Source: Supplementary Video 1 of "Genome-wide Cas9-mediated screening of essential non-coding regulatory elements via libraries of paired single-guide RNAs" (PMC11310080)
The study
The authors use pairs of CRISPR guide RNAs to delete thousands of non-coding regulatory elements from human cells and test what they do. One ultra-conserved element, PAX6_Tarzan (PAX6_Ta), is also deleted in human embryonic stem cells, which are then put through cardiomyocyte differentiation.

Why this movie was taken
It is the unedited ("WT", parental) control, NKX2-5 eGFP/w human embryonic stem cells after the cardiomyocyte differentiation protocol. eGFP (green) reports expression of the cardiac marker gene NKX2-5, so green marks cells committed to the cardiac lineage; cells not expressing it, and empty areas, are dark. Single panel, GFP fluorescence channel only; companion videos show WT in brightfield and PAX6_Ta knockout cells in both channels. No label, clock or scale bar is visible in the first and last frames; the frame interval, day of differentiation and scale are not stated for the video.

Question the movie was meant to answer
In the unedited control culture, how is the NKX2-5 reporter signal distributed, and does the cell layer move over time, and if so, where and with what rhythm?

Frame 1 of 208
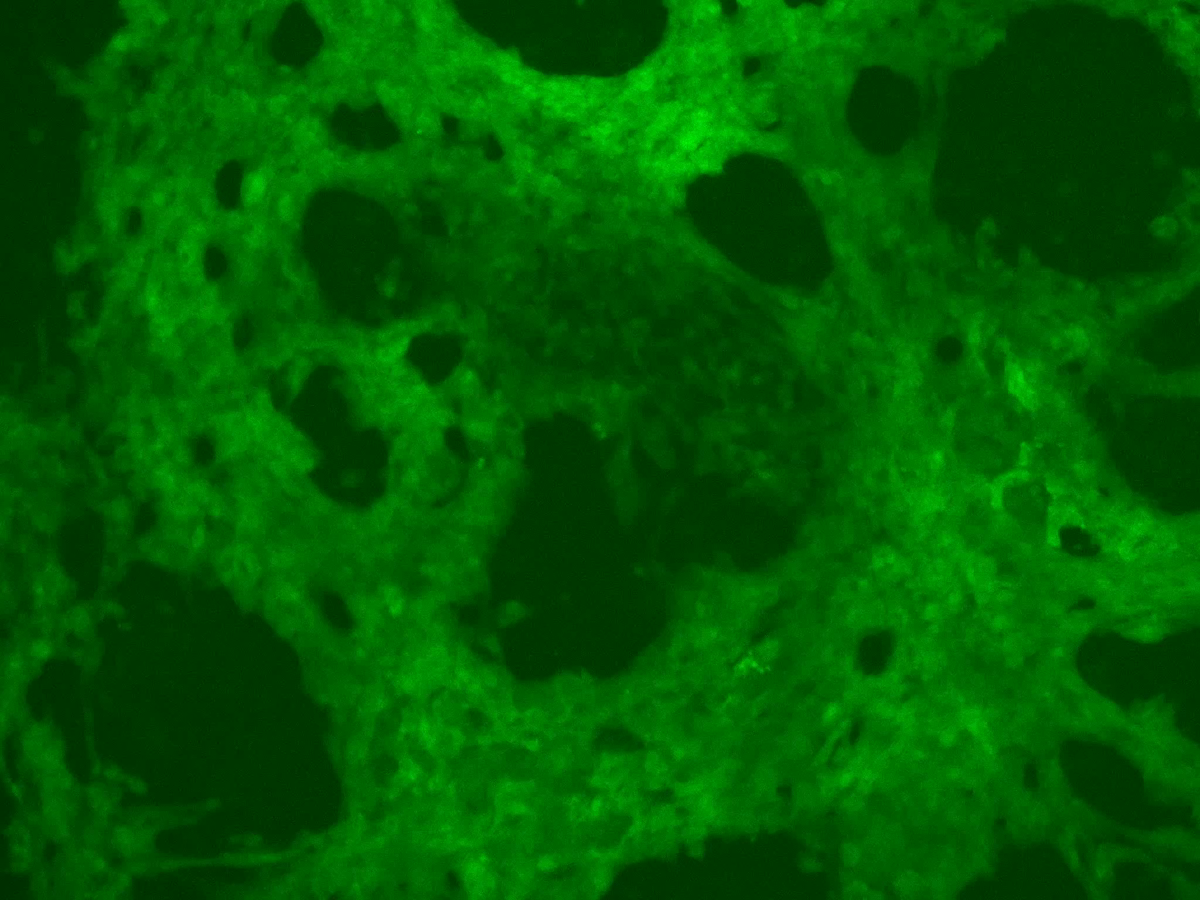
These human embryonic stem cells have been driven through mesoderm toward heart muscle, and cells over roughly two-thirds of the field have switched on NKX2-5, an early cardiac transcription factor. In this line eGFP is expressed from one NKX2-5 allele and marks both committed cardiac mesoderm and cardiomyocytes [PMC6828809], so the signal reports promoter activity and cardiac commitment, not contractile function itself. In other stem-cell-derived cardiomyocyte cultures, spontaneously depolarising cells trigger calcium entry and release, sarcomeres shorten, and gap junctions pass the impulse on so that the layer beats as a unit. The movie tests whether this unedited layer, the baseline for the PAX6_Ta deletion, does so.

The reporter-positive cells form a continuous, multicellular network around rounded gaps, with thin strands bridging some of them. The smooth, curved gap margins and stretched strands suggest a sheet under tension, probably from cell contractility and compaction. Signal is strongest in the tissue bordering the upper gaps and weak in a central region where scattered positive cells remain; that region may hold more non-cardiac cells or simply be thinner, since layer thickness also affects brightness. The truly dark gaps could be bare or hold NKX2-5-negative cells, which this channel cannot distinguish. A single frame cannot show beating, but the connected tissue offers a plausible path for a shared contraction.

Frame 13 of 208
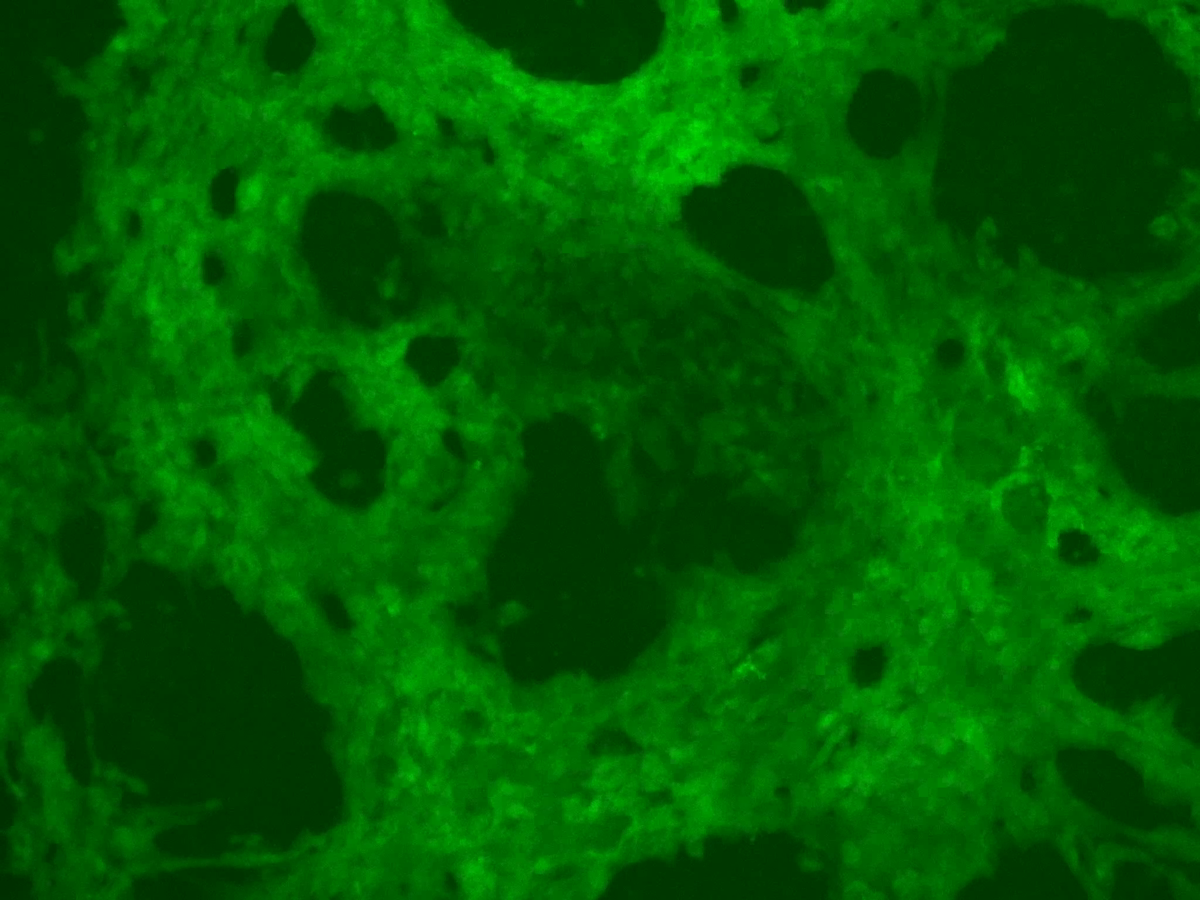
The cardiac layer is moving as a mechanically coupled sheet: NKX2-5-positive tissue above the central weak region shifts downward, pushing the upper rim of the adjacent gap inward while its lower rim barely moves, so the gap flattens and tilts. Small gaps in the upper left and lower right also drift down and left, by different amounts, whereas the margin of the large lower-left gap hardly moves. Such uneven strain means the sheet itself is deforming, not the stage drifting. The movement is fastest at the start, about half done by frame 5, and then dies away.

A fast start with a decaying tail looks like relaxation: probably sarcomeres that had shortened before frame 1 are releasing and the sheet is recoiling, with neighbouring tissue carried along through cell junctions. The brightest upper tissue fits this, as it spreads by several percent and dims by about as much, too quickly for eGFP turnover. No full cycle has been seen, so rhythm is still unproven. The reporter pattern is otherwise constant.

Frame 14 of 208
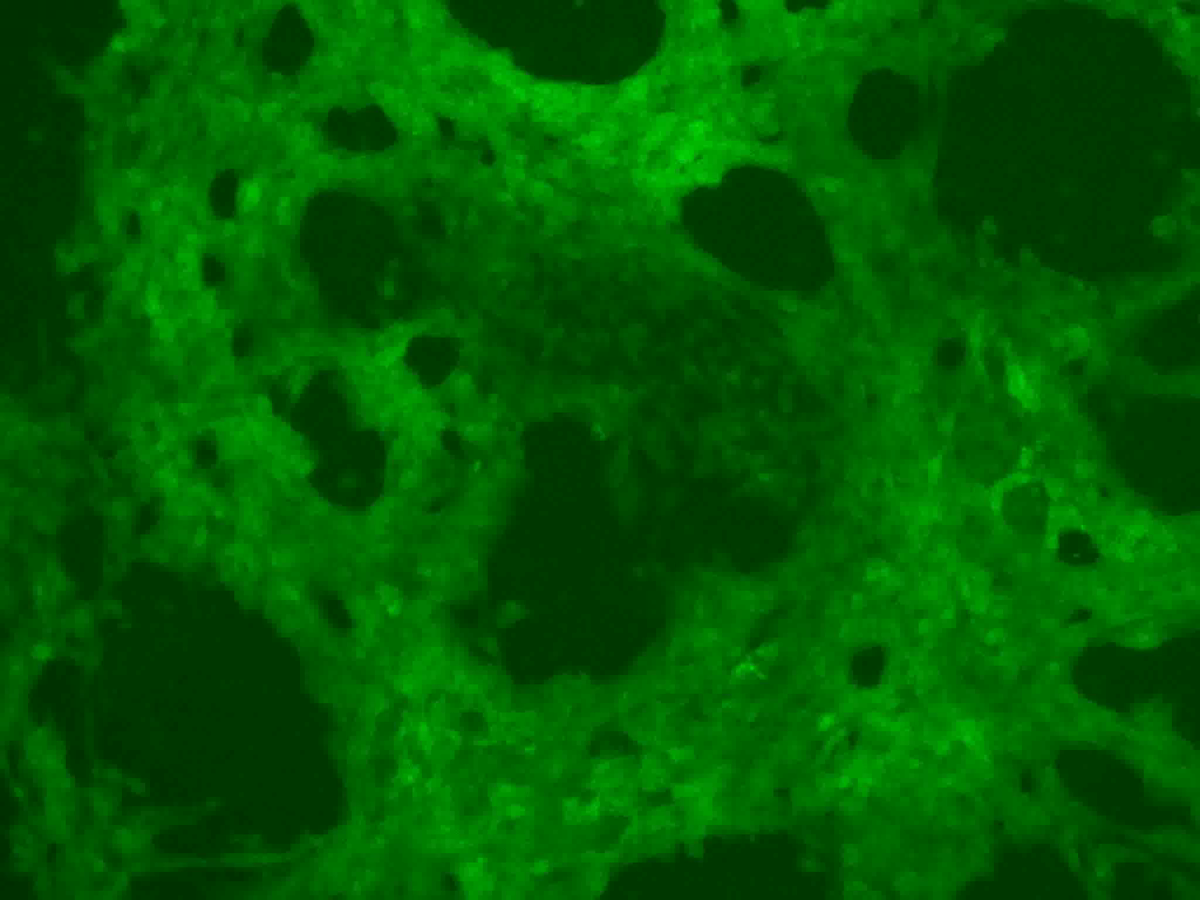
The cardiac layer barely moves over this single-frame step. The rims of the gap above the weak central region, the small gaps in the lower-right and upper-left tissue and the bridging strands keep their shapes and settle only slightly further down and left, a few percent of the excursion just seen. The deformation has not reversed; this fits the slowing already noted, with active tension and the elastic recoil of the stretched sheet probably near balance. The pause could be the resting interval after relaxation or a brief hold near peak shortening. Near-stillness alone cannot separate these, and rhythm remains unproven until the tissue moves back and repeats the excursion.

The NKX2-5 reporter keeps the same distribution. The cells look smoother only because this frame is more heavily compressed, so the lost texture is not evidence of reporter loss or cell change.

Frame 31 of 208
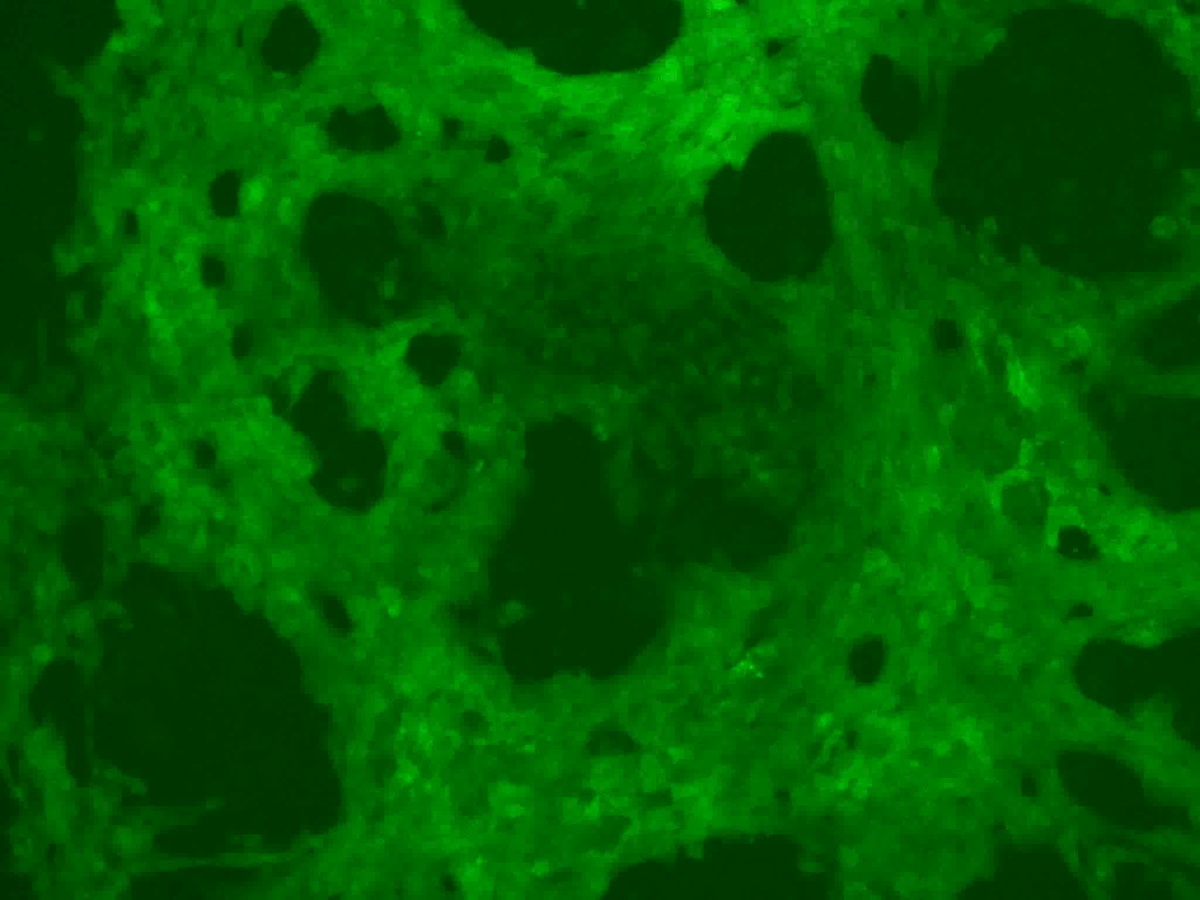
The cardiac layer has reversed its motion, which makes beating much more likely. After staying almost still for a few frames, the NKX2-5-positive tissue above the weak central region moves up and to the right, fastest midway through the interval and slower toward the end. The gap it borders reopens vertically and narrows as its left rim is drawn in. Tissue further right slides upward, while the margins on the left and around the large lower-left gap barely move.

These movements converge on the upper-right tissue, where the small gap also narrows and fine streaks between the gaps become more distinct. This favours active shortening there, probably calcium-triggered sarcomere contraction pulling on passive neighbours. The earlier downward shift would then be relaxation, and the pause rest. Elastic recoil after contraction elsewhere remains possible. The layer has reversed only once, so regular rhythm is unproven. Reporter distribution is unchanged, and the moving region is more local than its expression.

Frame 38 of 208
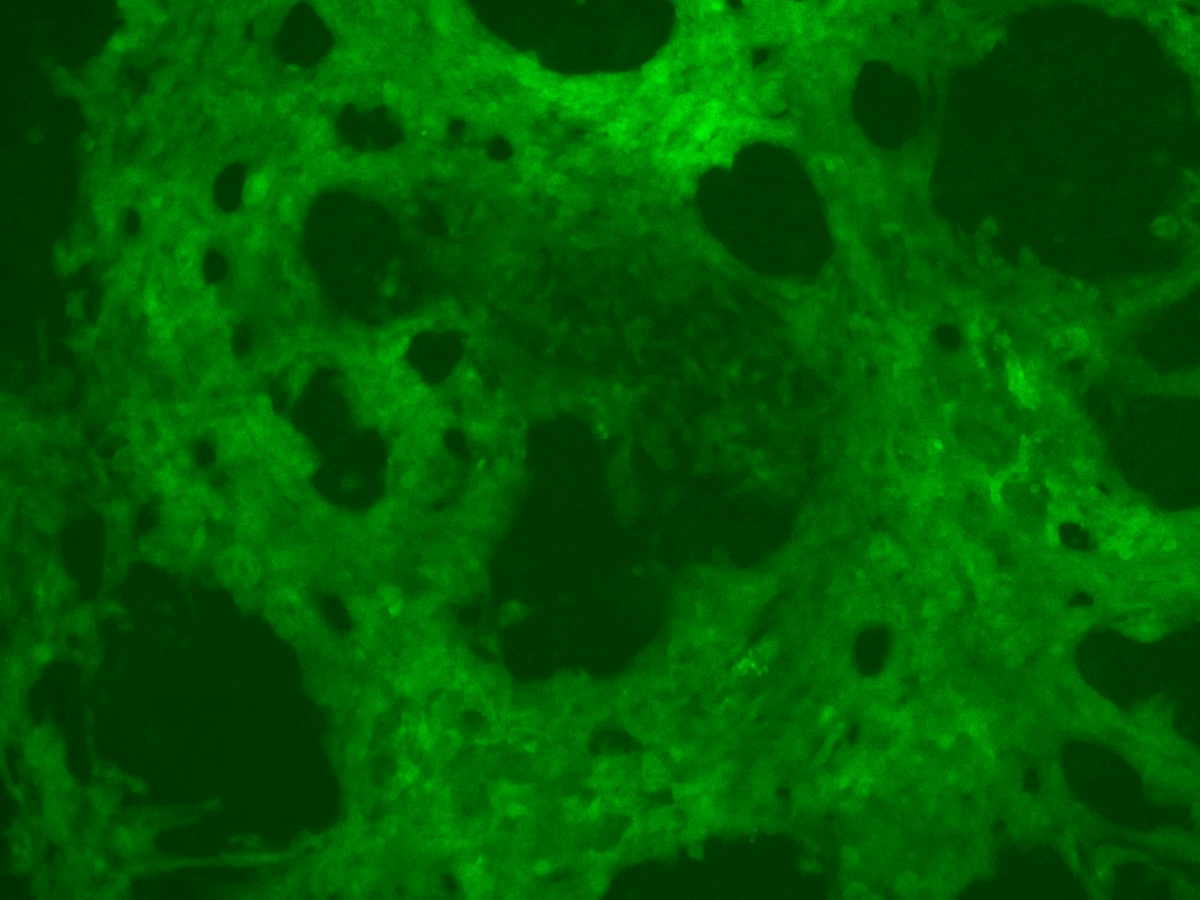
The cardiac layer passes its contraction on: the upper-right tissue that shortened first starts to let go while cells in two neighbouring areas shorten, as expected of spontaneous beating. The bright upper tissue still rises a little, then turns back, first mainly leftward and then also down, and the motion is still building at the end. The gap it borders tilts and flattens, partly because the tissue beneath it is still rising.

Surrounding tissue converges on two places: the brightest upper tissue, where the upper-left gaps move right, the small upper-right gap moves left and the topmost gap narrows; and the band right of the weak region, where tissue above starts down while tissue below moves up. Each area shrinks by about a tenth from its resting size, so cells are probably shortening actively there. The upward stroke and this convergence are then two stages of one contraction, with upper-right release overlapping the second.

The lower-left margin stays still, so contraction or compliance is uneven. The converging upper tissue brightens by up to a tenth as it compacts, which is enough to explain the change; new eGFP could not mature this fast. One partial repeat does not establish regular rhythm.

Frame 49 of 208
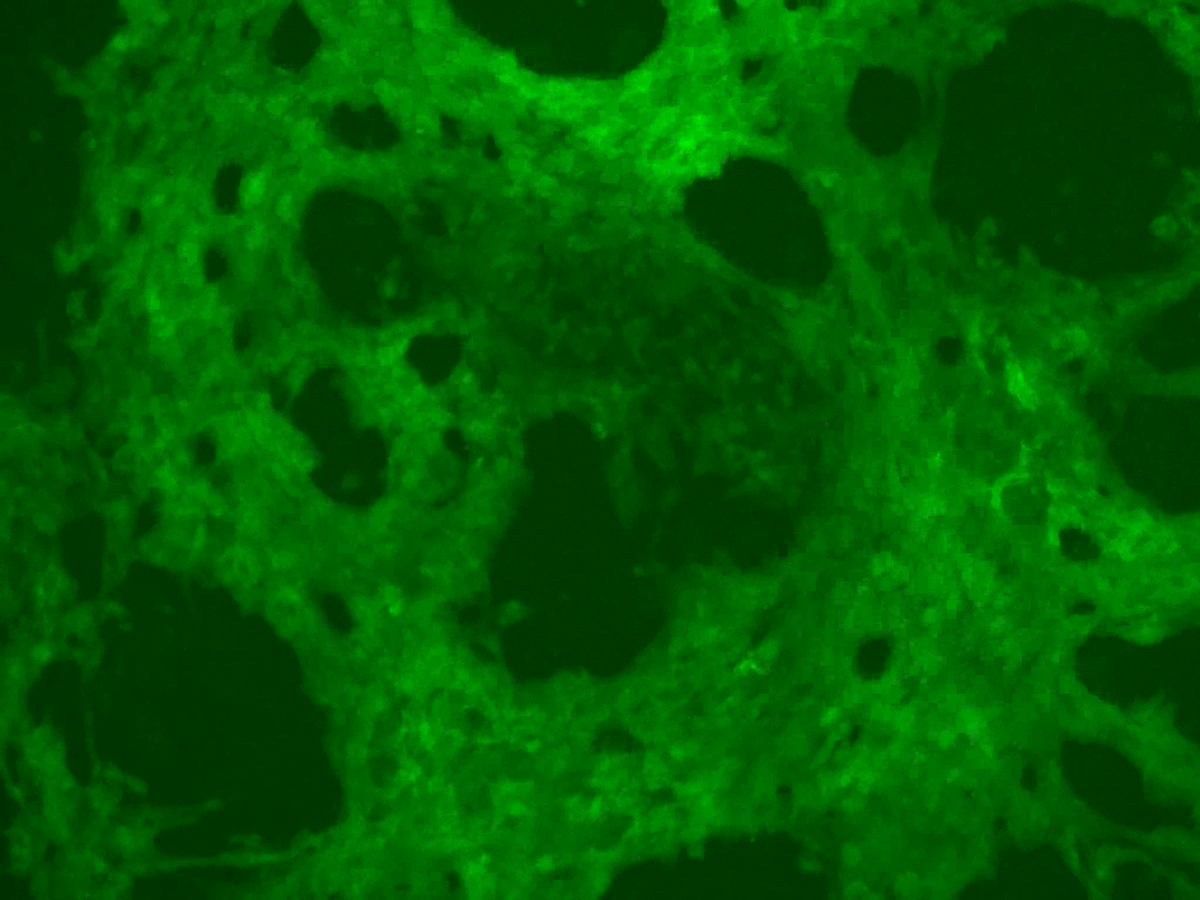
The cardiac layer continues its downward excursion but is slowing, and its parts no longer move in opposition. The NKX2-5-positive tissue above the weak central region keeps shifting down and left, tilting the gap it borders and drawing it out obliquely, with the leftward motion slowing by the end.

The convergence I described at frame 38 has broken up. The upper-left gaps now drift left with the bright upper tissue, and tissue below the right-hand band, which rises until about frame 43, settles back down late in the interval. Both late sites regain part of the area they lost, so the early part is probably the end of active shortening there and the later part mostly relaxation and elastic recoil. Pulling by cells farther left could contribute to the leftward drift.

The left and lower-left margins remain nearly still, perhaps better anchored or less contractile. Reporter distribution is unchanged. The second excursion is not yet complete, so its period cannot be judged.

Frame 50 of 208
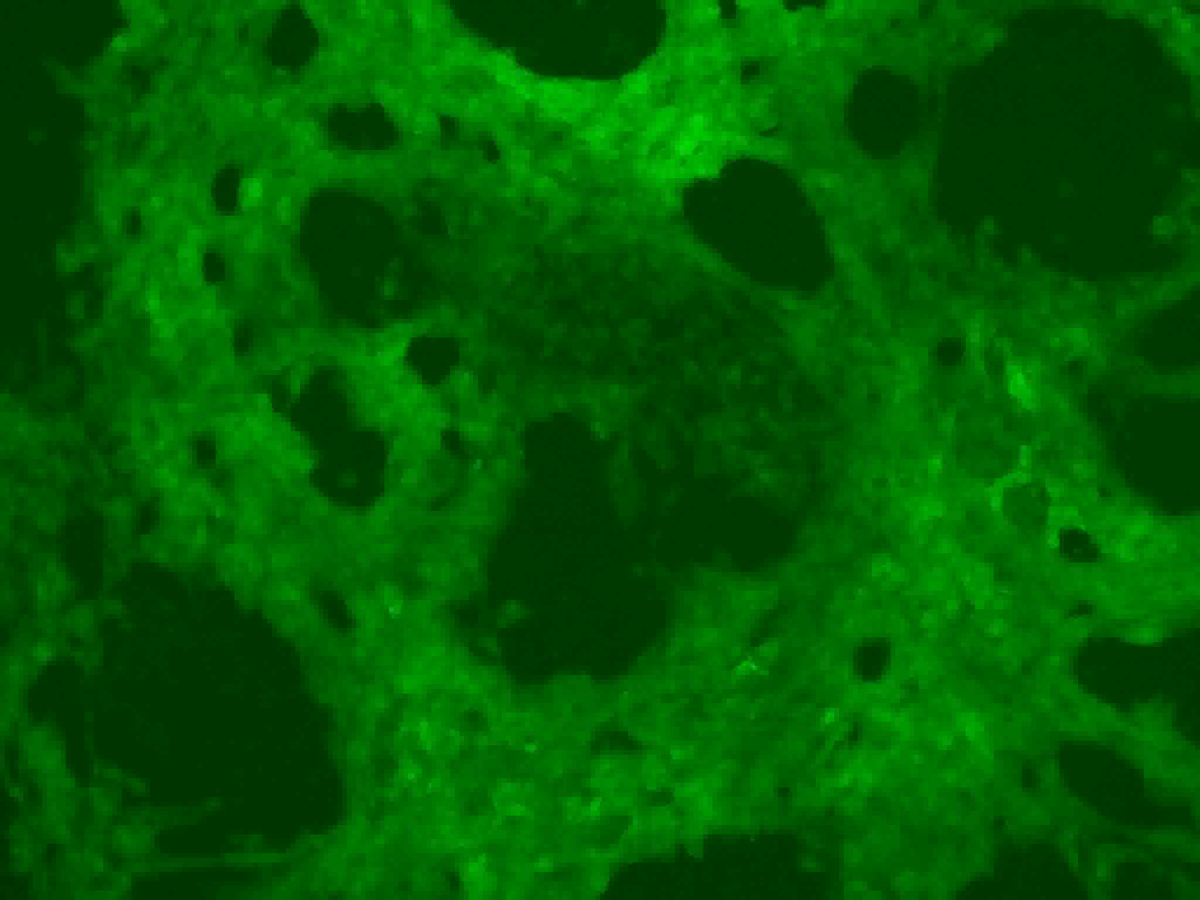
The cardiac layer is still relaxing: over this single-frame step the whole moving region slips further in the direction it was already going. The gap beside the weak central region and the small gap in the lower-right tissue move down, and the upper-left gaps move left, by a small but coherent amount. There is no renewed convergence on the two late shortening sites, and no upward return has begun.

The parts move together rather than toward one another, which fits sarcomeres releasing and the stretched sheet recoiling rather than a new contraction. The step is larger than the ones just before it, probably because compression held those frames back and this one catches up, so it does not mean the tissue has sped up. Unlike frame 14, this is not yet a pause, and the length of a cycle cannot be read from it.

NKX2-5 reporter distribution is unchanged; the loss of fine cell texture in the lower-right tissue comes from heavier compression, not from the cells.

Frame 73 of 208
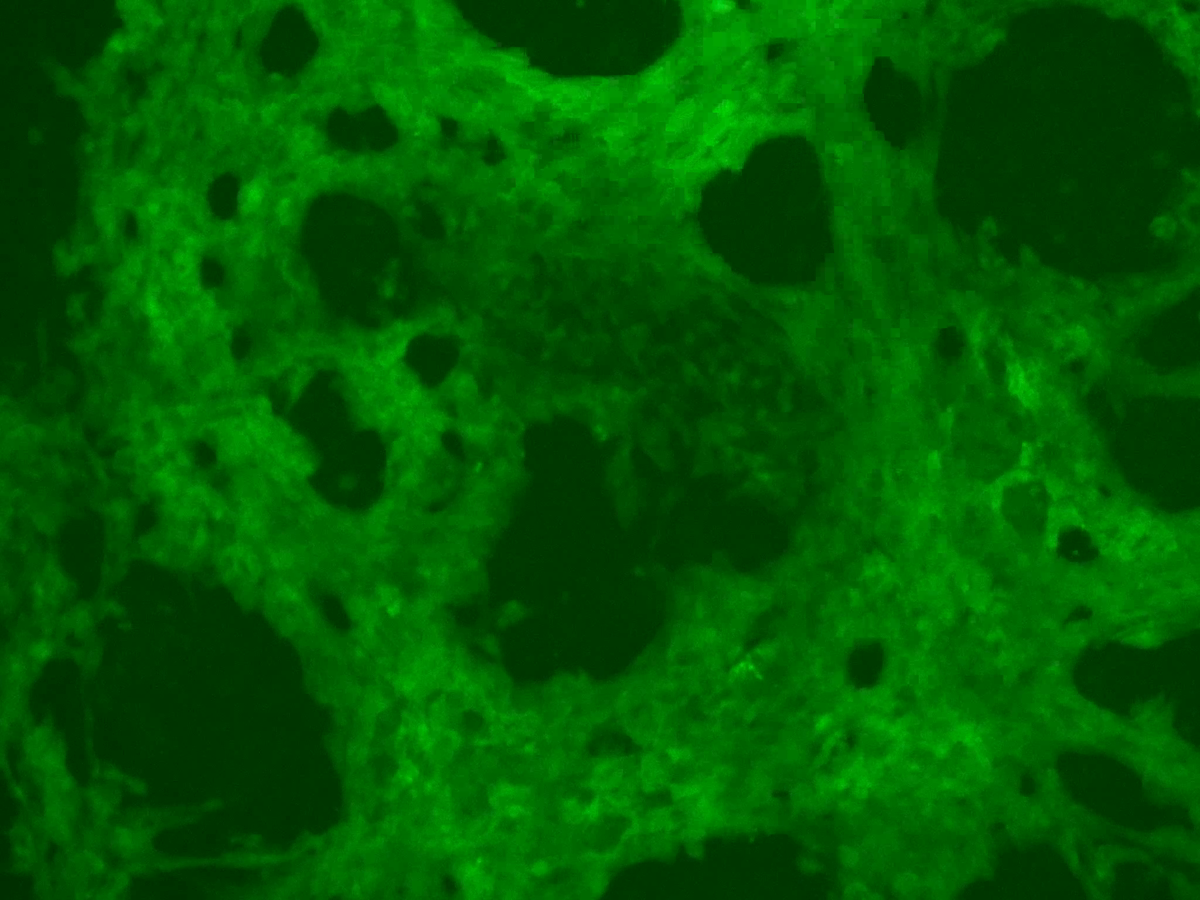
The cardiac layer finishes relaxing, rests only briefly, then launches a second upward stroke, so its motion now looks like repeated beating. The NKX2-5-positive tissue above the weak central region keeps settling downward, ever more slowly, until about frame 58. It starts right again near frame 62 and then moves up and right, accelerating to the end. The gap it borders becomes narrower and taller, the small upper-right gap narrows and rises, and streaks sharpen in the tissue between them, while the left and lower-left margins barely move.

A slow settling followed by an accelerating stroke suggests that calcium-triggered sarcomere shortening in this upper-right tissue pulls on its neighbours. The right-hand band is stretched as it is drawn upward, so it is probably being pulled at this stage rather than shortening itself. The two upward strokes start about 45 frames apart, and the true rest between recoil and stroke lasts only a few frames. Two strokes give one interval, which cannot establish regularity. Reporter distribution is unchanged.

